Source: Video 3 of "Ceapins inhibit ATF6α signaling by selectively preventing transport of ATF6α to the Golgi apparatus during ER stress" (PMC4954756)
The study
ATF6α is a membrane protein of the endoplasmic reticulum (ER) that takes part in the response to ER stress. The authors use Ceapins, pyrazole amides found in a cell-based screen for modulators of ATF6α signalling, to study how ATF6α is controlled in cultured human cells.

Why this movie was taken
It belongs to a set of six comparing vehicle, ER stressor, stressor plus a Ceapin, and Ceapin alone. Here live U2-OS cells (human osteosarcoma) stably expressing low levels of GFP-ATF6α receive 100 nM thapsigargin, which blocks the ER calcium pump, together with Ceapin-A1 (10 µM in the video legend; the related figure gives 5 µM). Single panel, greyscale: the only signal is GFP, which reports full-length GFP-ATF6α and also its GFP-bearing N-terminal fragment if it is cut. Spinning disk confocal, 37 °C, one frame per minute; the printed clock runs from -5 to 139 min. Time 0 is the last frame before compounds were added. No scale bar in the frames.

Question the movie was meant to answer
Does the distribution of GFP-ATF6α in the cell change after stressor and Ceapin-A1 are added together, and if so how, where and when?

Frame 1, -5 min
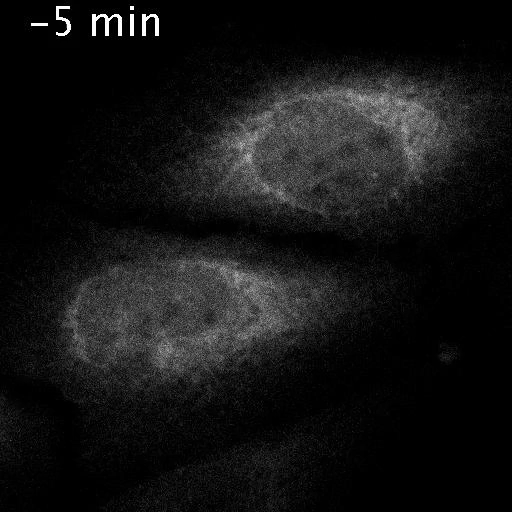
ATF6α is an ER membrane protein with a stress-sensing domain in the ER lumen and a transcription factor domain facing the cytosol, which carries the GFP here. From other work, unfolded protein in the ER lets ATF6α leave in COPII vesicles for the Golgi, where the proteases S1P and S2P cut it in turn. The freed N-terminal fragment then enters the nucleus and switches on chaperone and other ER quality-control genes. Thapsigargin should trigger this by draining ER calcium, on which luminal folding depends. The experiment asks whether ATF6α still takes this ER-Golgi-nucleus route when Ceapin-A1 arrives with the stressor.

Five minutes before time 0, the cells are untreated and most GFP-ATF6α appears to reside in the ER. In the two main cells it outlines the nuclear envelope, which is continuous with the ER, and fades outward through the perinuclear cytoplasm. Both nuclei are dimmer than this rim but not empty, with darker areas that are probably nucleoli; this could be a little fragment from basal cleavage, or out-of-focus ER light. A brighter patch beside the lower cell's nucleus could be dense ER or Golgi, which GFP alone cannot distinguish. The upper cell is brighter, so expression or focus differs between cells.

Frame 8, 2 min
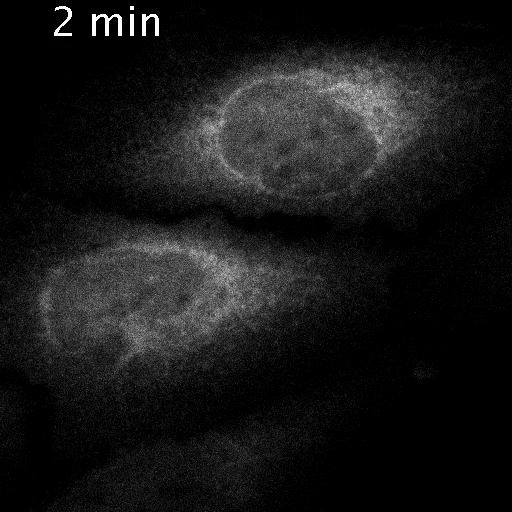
Two minutes after thapsigargin and Ceapin-A1 were added, GFP-ATF6α is still in the ER: it outlines both nuclear envelopes and fills the same perinuclear cytoplasm, densest on the same sides of each nucleus. Neither nucleus has gained signal relative to its rim, and the nucleolus-like dark areas remain, so no new fragment has visibly accumulated there. The envelope looks crisper, especially in the upper cell, but both cells moved together after the addition, so a change of focus is more likely than recruitment of ATF6α.

This stillness does not yet reveal a Ceapin effect. In other work thapsigargin blocks the calcium pump and lets ER calcium leak out over minutes, while ATF6α's export, Golgi cleavage and nuclear entry take longer. The patch beside the lower cell's nucleus was present throughout the untreated period, so it is not a response to the compounds; its slightly sharper, branched look now probably reflects the same change of focus.

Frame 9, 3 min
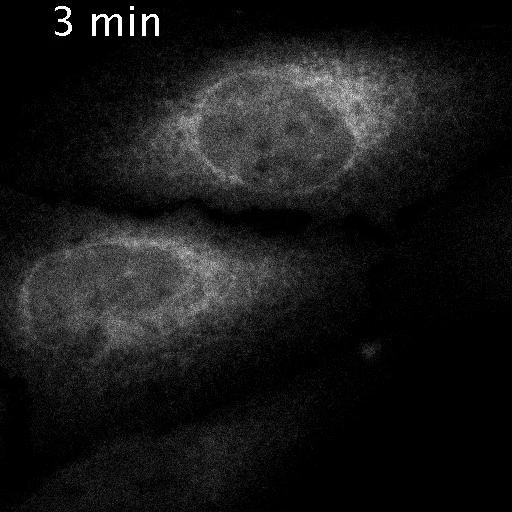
GFP-ATF6α stays in the ER three minutes after thapsigargin and Ceapin-A1 were added. It still lines both nuclear envelopes and is densest in the same perinuclear regions, and neither nucleus has brightened relative to its rim. The cytoplasm shows no new compact Golgi-like cluster or bright foci, so the frames reveal neither export nor retention of ATF6α in a new structure. Both cells shifted together by about the same amount, which is movement of the field rather than migration.

The patch beside the lower cell's nucleus has lost some of the sharpness it had a minute ago, and the nucleolus-like dark areas in the upper nucleus look different. Both fit a slightly changed focal plane and support the earlier view that the branched look was not a response. ER calcium is probably falling by now, but whether Ceapin-A1 alters ATF6α's response cannot yet be judged.

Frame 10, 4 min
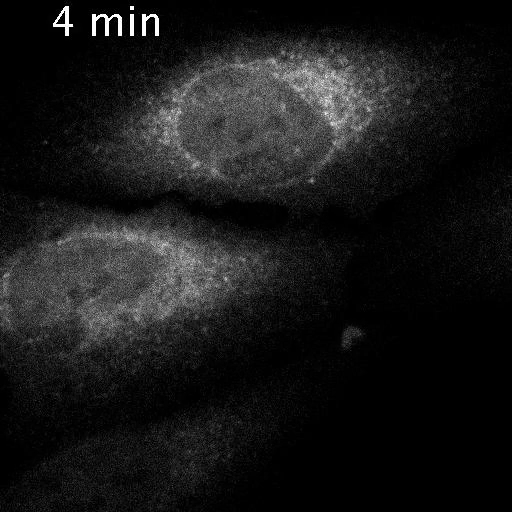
GFP-ATF6α seems to be starting to cluster within ER membranes about four minutes after thapsigargin and Ceapin-A1 were added. In the upper cell, the smooth nuclear envelope signal has become beaded, and small bright spots now pepper the dense ER on both sides of the nucleus. Fainter spots appear in the lower cell's perinuclear cytoplasm. A focus change alone is a poor explanation, because the crisper envelope at 2 min was not beaded, but the spots must persist to count as a response.

The spots are scattered along the envelope and ER rather than gathered into one Golgi-like cluster, and neither nucleus has brightened. This suggests ATF6α molecules already in the membrane are gathering locally, probably because Ceapin-A1 is acting, rather than travelling to the Golgi. Cargo collecting at ER exit sites, driven by thapsigargin, could also make spots; GFP alone cannot separate these. The few spots over the upper nucleus probably lie on the envelope above or below it.

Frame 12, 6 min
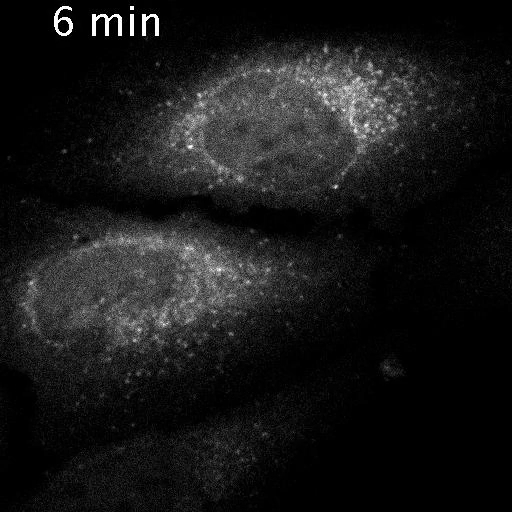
GFP-ATF6α is gathering from the continuous ER membrane into discrete foci, and the spots first seen at 4 min now count as a real response. They sharpened step by step over two minutes in both main cells, and fainter ones appear in the dim third cell. One focus on the upper cell's nuclear envelope kept its place and brightened. Foci now also dot the outlying cytoplasm, while the haze between them has thinned and the envelope is patchier, so existing molecules are probably being concentrated; a few minutes is too short for new synthesis to explain this.

Neither nucleus has brightened and no compact Golgi-like cluster has formed, so activation is not visible. Ceapin-A1 is the likely cause: in the companion movie with thapsigargin alone ATF6α is still smooth ER at 6 min, whereas with Ceapin-A1 alone similar foci appear at 5-6 min. Later work found that Ceapins tether ATF6α to the peroxisomal membrane protein ABCD3 and keep it out of ER exit sites (PMC6588346). Scattered peroxisomes touching the ER would fit this pattern better than cargo loading, although this movie has no second marker to show it.

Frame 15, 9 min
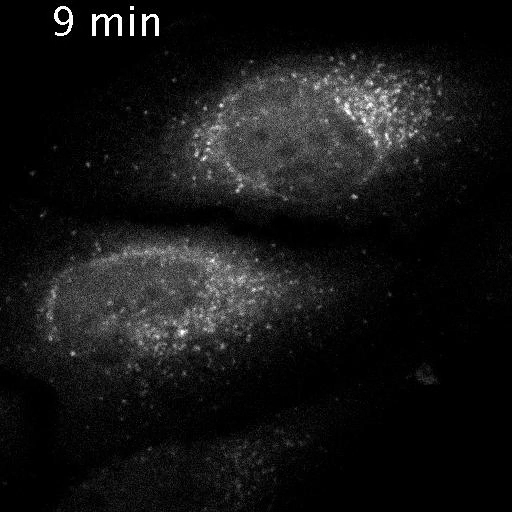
GFP-ATF6α continues to leave the continuous ER membrane and collect in foci that persist. In the upper cell, the foci have become brighter and better separated on both sides of the nucleus, while the haze between them and in the outer cytoplasm has faded. Part of the envelope has dimmed beside a focus that has held its place since 6 min, so this focus now stands out almost alone. This gradual shift fits ATF6α diffusing in the membrane until local sites capture it, which probably reflects Ceapin-A1 action.

The lower cell is responding more slowly or less completely: one spot has become prominent beside its nucleus, but much of its upper envelope remains smooth. Neither nucleus has gained signal, and the foci have not converged on a Golgi-like cluster. Persistent foci without onward movement lean towards retention over export, but nine minutes is still early for Golgi delivery: with thapsigargin alone, ATF6α is also still largely spread through the ER at this time.

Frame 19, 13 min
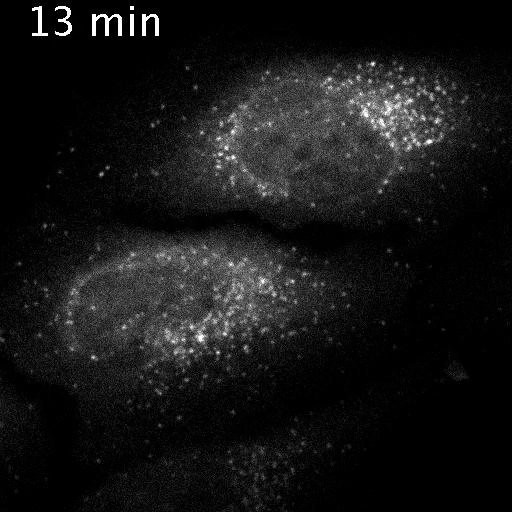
GFP-ATF6α keeps shifting from continuous ER membrane into foci, and the lower cell is now catching up. Its upper envelope was still fairly smooth at 10 to 11 min, then broke into beads by 13 min as foci beside the nucleus brightened and separated. The dim third cell is also clearly punctate, so the cells share one response and differ mainly in pace. In the upper cell, foci have grown brighter and more distinct, probably because the same sites keep capturing diffusing ATF6α, though merging of small clusters is possible.

The focus I said had held its place on the upper envelope is less certain: two foci have occupied that stretch since 10 min, so it may have moved or been replaced.

Neither nucleus has gained signal, although fading rims make them stand out more. Foci remain spread to the outlying cytoplasm without gathering in a Golgi-like cluster, which still favours retention by Ceapin-A1.

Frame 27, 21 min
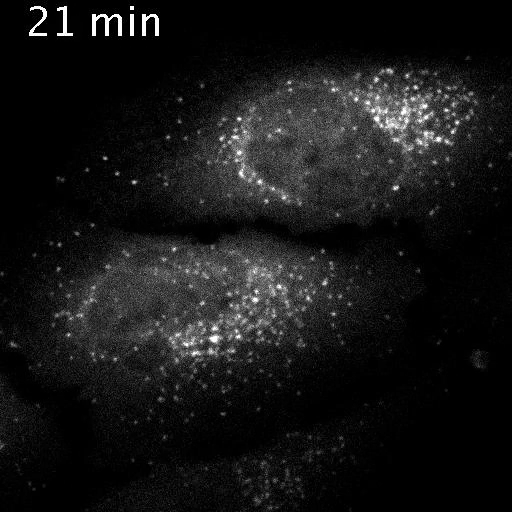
GFP-ATF6α remains held in foci, and its redistribution has slowed: most of the move out of continuous ER membrane happened between 4 and 13 min, with only refinement since. The number of foci has levelled off while they still brighten a little, as expected if a fixed set of capture sites collects the last free ATF6α. In the upper cell, foci are now strung along one side of the nuclear envelope, while the opposite side has dimmed, and its short row of spots has given way to one bright focus since about 16 min. Those spots may have merged, but one-minute sampling cannot exclude movement out of focus. The lower cell's envelope kept a fairly continuous arc until about 20 min and is now patchier, so it still lags.

Both nuclei have dimmed as the ER haze cleared, by about a fifth in the upper cell and a tenth in the lower. Much of their early light was therefore probably out-of-focus ER, although bleaching could contribute. With thapsigargin alone, ATF6α is already concentrating into a compact juxtanuclear, Golgi-like patch at this time; here the perinuclear foci remain separate, which makes retention increasingly likely.

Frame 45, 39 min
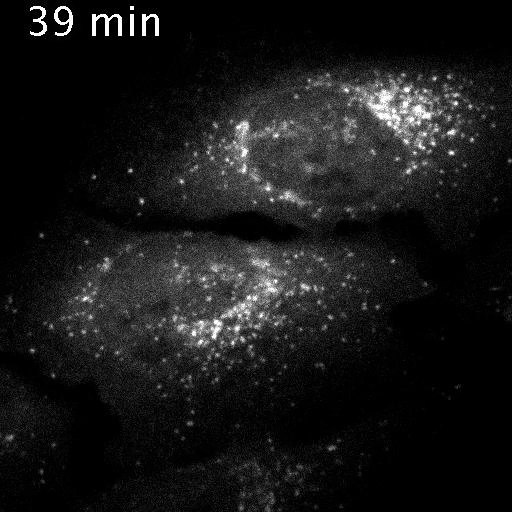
GFP-ATF6α is still held mostly in foci, but from about 27-30 min some of those beside the nucleus begin to crowd into larger patches. In the upper cell, the beaded stretch of nuclear envelope thickens into short, nearly continuous segments by 39 min, hazy patches appear over the nucleus, and the dense field beside it becomes brightest and least resolved against the nuclear edge. The lower cell's perinuclear foci similarly draw into a band. My note that perinuclear foci stay separate therefore no longer holds everywhere.

ATF6α-rich membranes may be sticking together or being drawn inward, which a Ceapin-induced tether could promote. Partial arrival at the Golgi, which is often juxtanuclear, is a real alternative. However, patches following the envelope and lying over the nucleus suggest perinuclear ER at least as well. Outlying foci persist, and neither nucleus clearly gains signal, so there is still no visible build-up of cleaved fragment.

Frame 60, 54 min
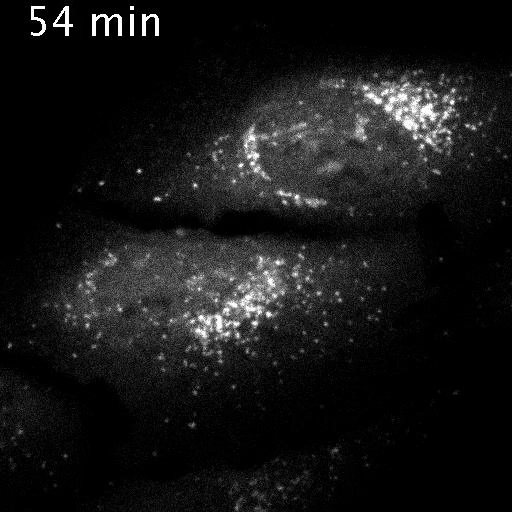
GFP-ATF6α is coarsening from many small foci into fewer, larger assemblies, continuing the crowding that began near 30 min. In the upper cell, the beaded nuclear envelope resolves gradually into two bright segments, a thick arc and a short bar, with a cleared gap between them from about 47-49 min. The hazy patches over the nucleus persist and sharpen into short elongated ones, probably envelope seen face-on or in a fold. Foci in the dense field beside the nucleus are drawn closer together, and the lower cell's perinuclear band becomes a broader cluster as scattered foci around it thin out. Merging or inward movement would explain both, though some outlying foci may have left focus.

Patches confined to stretches of envelope are hard to explain as Golgi, so they favour ATF6α held in ER membrane. With thapsigargin alone, by contrast, each cell by now shows one compact juxtanuclear, Golgi-like cluster and a smooth, fading envelope. The dense juxtanuclear fields here could still include some Golgi. The lower nucleus brightens by roughly 15-20% from its low at 39 min but only returns to its untreated level, and the upper nucleus rises slightly, so fragment release is not yet evident.

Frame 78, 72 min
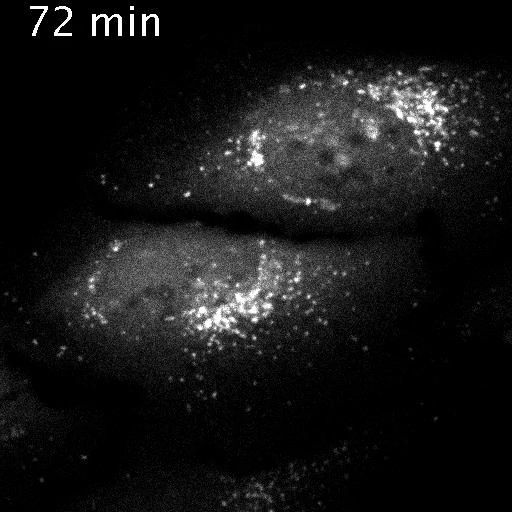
GFP-ATF6α remains in membrane-bound assemblies past an hour, and these are still being remodelled rather than emptied. In the upper cell, the envelope arc nearly rejoins the short bar at 57-60 min, then breaks from 63 min and draws into a compact cluster at the nuclear edge. The gap I called cleared was therefore temporary. Captured ATF6α probably still shifts along the envelope, although nuclear rotation or a focus change could contribute. One persistent patch lies next to a nucleolus-like dark area, which would suit an envelope fold reaching into the nucleus.

Coarsening is uneven: the lower cell's perinuclear cluster tightens as outlying foci thin out, while the upper cell's dense field remains granular and looser at its edge, unlike a consolidating Golgi.

The lower nucleus gains diffuse signal, by about a fifth since 54 min and now above its untreated level; the upper nucleus gains much less, though its nucleoli look clearer from about 63-66 min. Soluble fragment entering the nucleus would do this. A focal plane deeper in the nucleus or a thickening cell would too, and in the Ceapin-A1-only movie nuclei also brighten after about an hour without any stressor, so this is not evidence that thapsigargin has activated ATF6α.

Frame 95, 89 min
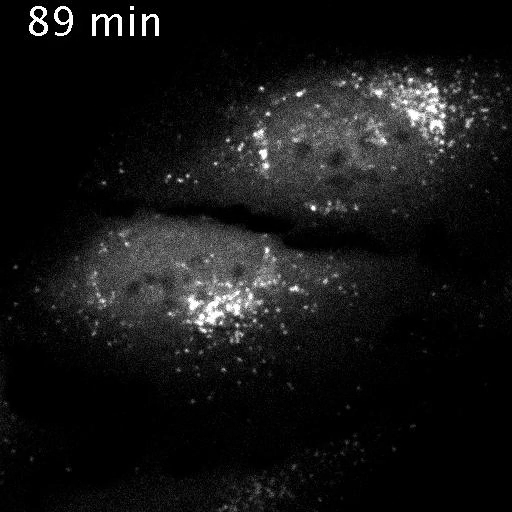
GFP-ATF6α is still held in membrane foci near 90 min, with slow rearrangement rather than release. In the lower cell, the juxtanuclear cluster keeps tightening as its edge thins out over the nucleus and on its outer side. The upper cell goes the other way: the thin, nearly continuous strip of envelope breaks up from about 75-78 min into a row of separate foci, and the cluster at the nuclear edge opens into a short column. My picture of general coarsening was therefore too simple; captured ATF6α probably redistributes locally along the envelope, with neighbouring assemblies joining or parting. Small changes in focus could add to this.

Both nuclei have a diffuse signal that spares nucleolus-like areas. These are clearer in the lower cell, partly because the cluster has withdrawn from over one of them. The lower nucleus keeps the signal it gained earlier, about a fifth to a quarter above its untreated level, but rises little further in this interval, and the upper nucleus edges up only slightly. A modest pool of soluble fragment is possible, but most bright ATF6α remains outside. This favours durable retention, although the foci's identity is unresolved without an organelle marker.

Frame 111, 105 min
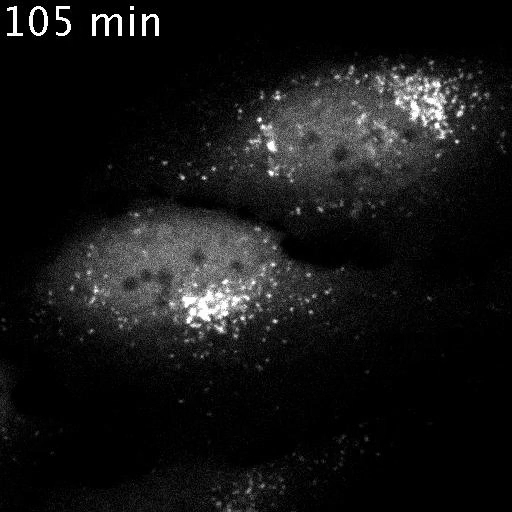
Most bright GFP-ATF6α is still held in foci at 105 min, while the lower nucleus resumes its gain in diffuse signal, by about 15% since 89 min, with a first step near 90 min. Its nucleolus-like dark areas stand out more sharply, as expected if a soluble GFP-bearing fragment fills the nucleoplasm. The upper nucleus rises by about half as much.

Some ATF6α may be cleaved, but a plane deeper in the nucleus could add to the effect, since the thin envelope arcs visible at 92-94 min give way to separate foci. The juxtanuclear foci show no visible loss, although their brightest parts are saturated. The lower cell's cluster stays dense while the upper cell's column of foci persists at its nuclear edge, so retention still dominates. Nuclei brighten over the same period with Ceapin-A1 alone, and so does the nucleus of one of the two vehicle cells as its ER brightens. Basal cleavage, rising expression or cell thickening is therefore as likely as stress-driven escape from Ceapin-A1.

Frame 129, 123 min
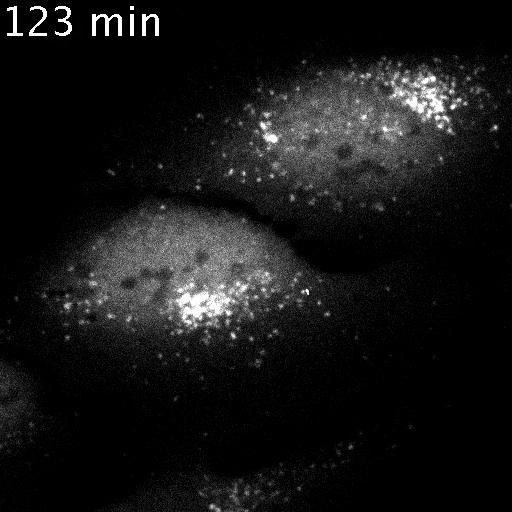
GFP-ATF6α remains trapped mainly in foci past two hours, while the lower nucleus keeps its diffuse signal instead of losing it again. That signal fills the nucleoplasm around nucleolus-like dark areas throughout the interval, so a brief focus change explains it poorly, and a pool of soluble fragment is more plausible. It climbs only a little further, and the dense juxtanuclear foci are not visibly depleted. Basal cleavage would explain this as well as slow leakage past the Ceapin-A1 block, because nuclei also brighten late when Ceapin-A1 is given without a stressor.

In the upper cell, the column along the nuclear edge stays lined up until about 111 min, then breaks from 114 min into a compact cluster with scattered foci below it. The captured ATF6α assemblies are therefore still mobile, perhaps carried by ER movement or nuclear rotation. From about 114 min, small dark gaps appear among the lower cell's foci at the far end of its nucleus; these are probably vacuoles or other organelles excluding GFP. They need not signal stress, since a similar round gap appears beside a nucleus in the vehicle movie.

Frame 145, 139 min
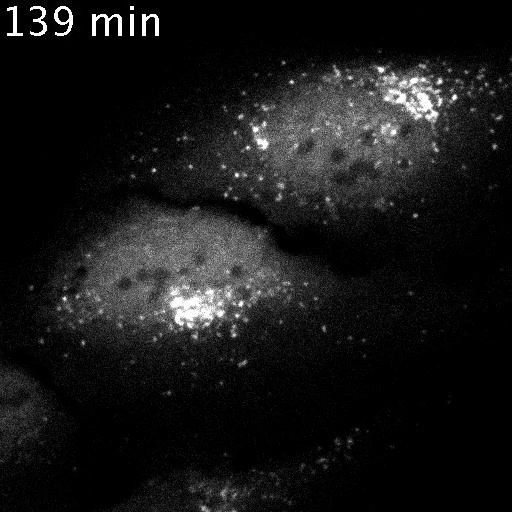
GFP-ATF6α ends the movie still captured in membrane foci, more than two hours after thapsigargin and Ceapin-A1 were added. Both juxtanuclear clusters stay in place and dense, but individual foci remain resolvable and outlying ones persist, so the trapped protein is being rearranged rather than emptied. At the upper cell's nuclear edge, captured ATF6α draws into a rounded, very bright body by about 130 min, which loosens again into two or three foci by 139 min.

The upper nucleus shows its nucleolus-like dark areas more distinctly from about 131 min without a matching rise in signal, so a slightly different focal plane is likely. The lower nucleus stops gaining and looks a little dimmer by 139 min, yet remains about half again as bright as before treatment. A nuclear fragment pool is therefore plausible there but no longer building up, which fits basal cleavage or slow leakage better than delayed full activation. One or two dark gaps persist beside this nucleus, fewer than before.

Overall, ATF6α moved within minutes from continuous ER into lasting foci. The companion movies tie this to Ceapin-A1: it does the same alone, whereas thapsigargin alone sends ATF6α into compact Golgi-like clusters.

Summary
ATF6α normally resides in the ER. From other work, stress sends it to the Golgi, where S1P and S2P release a fragment that enters the nucleus. Here GFP-ATF6α began in continuous ER and nuclear envelope (-5 min) and stayed there until about 3 min after thapsigargin and Ceapin-A1 were added. Foci appeared at 4 min and were unmistakable at 6 min. By 13-21 min they had taken up much of the ER haze, with the lower cell lagging; their number then held steady. Capture of ATF6α diffusing in the membrane probably explains this. From about 30 min, juxtanuclear foci crowded into clusters, while others persisted on the envelope and in outlying cytoplasm to 139 min.

Both nuclei dimmed as the haze cleared, then recovered. The lower nucleus rose gradually from about 40 min, passed its untreated level near an hour and levelled off after about 120 min at about half again that level. The upper nucleus rose much less. Limited fragment release is plausible alongside dominant retention, but it need not be a response to stress.

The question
Yes, GFP-ATF6α redistributes: from continuous ER to scattered foci at 4-6 min (compare -5 and 6 min), largely by 21 min, then into juxtanuclear clusters with persistent outlying foci (89 and 139 min). The movie answers where and when clearly for these few cells. The companion movies supply the cause: Ceapin-A1 alone makes the same foci at 5-6 min, and later juxtanuclear clusters, while thapsigargin alone leaves ATF6α in smooth ER at first and gathers it into compact Golgi-like clusters from about 15-21 min. Ceapin-A1 therefore overrides the stressor's route. Whether cleavage is fully blocked is answered only partly, because nuclear signal rises late here but also with Ceapin-A1 alone. The movie cannot identify the foci's membrane or exclude some Golgi in the clusters; those points need organelle markers.

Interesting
1. Late nuclear signal. The lower nucleoplasm outshines its cytoplasm well before the end. Because nuclei also brighten with Ceapin-A1 alone and in one of two vehicle cells, basal cleavage, rising expression or cell thickening may explain it as well as escape from capture. Confidence in the rise is good for the lower cell, low for its cause. Test with z-stacks, a nuclear marker, S1P inhibition and fragment immunoblots.

2. Foci crowd beside the nucleus. Captured ATF6α membranes may be carried inward, stick together or partly reach the Golgi. Crowding is fairly certain and also occurs without stressor, so it does not require stress-driven Golgi delivery; its cause is not known. Test by tracking foci with ER, Golgi and peroxisome (ABCD3) markers, with and without nocodazole. Later work shows that Ceapins tether ATF6α to ABCD3, and that foci formed after prolonged stress alone lack ABCD3 (PMC6588346).

3. Envelope assemblies remodel. In the upper cell, arcs and bars join, break and compact between about 47 and 139 min, suggesting that ATF6α exchanges between sites or that whole assemblies move. Confidence is moderate to low, because nuclear rotation or focus could mimic this. Test with faster volumetric imaging, photobleaching of single foci and an envelope marker.

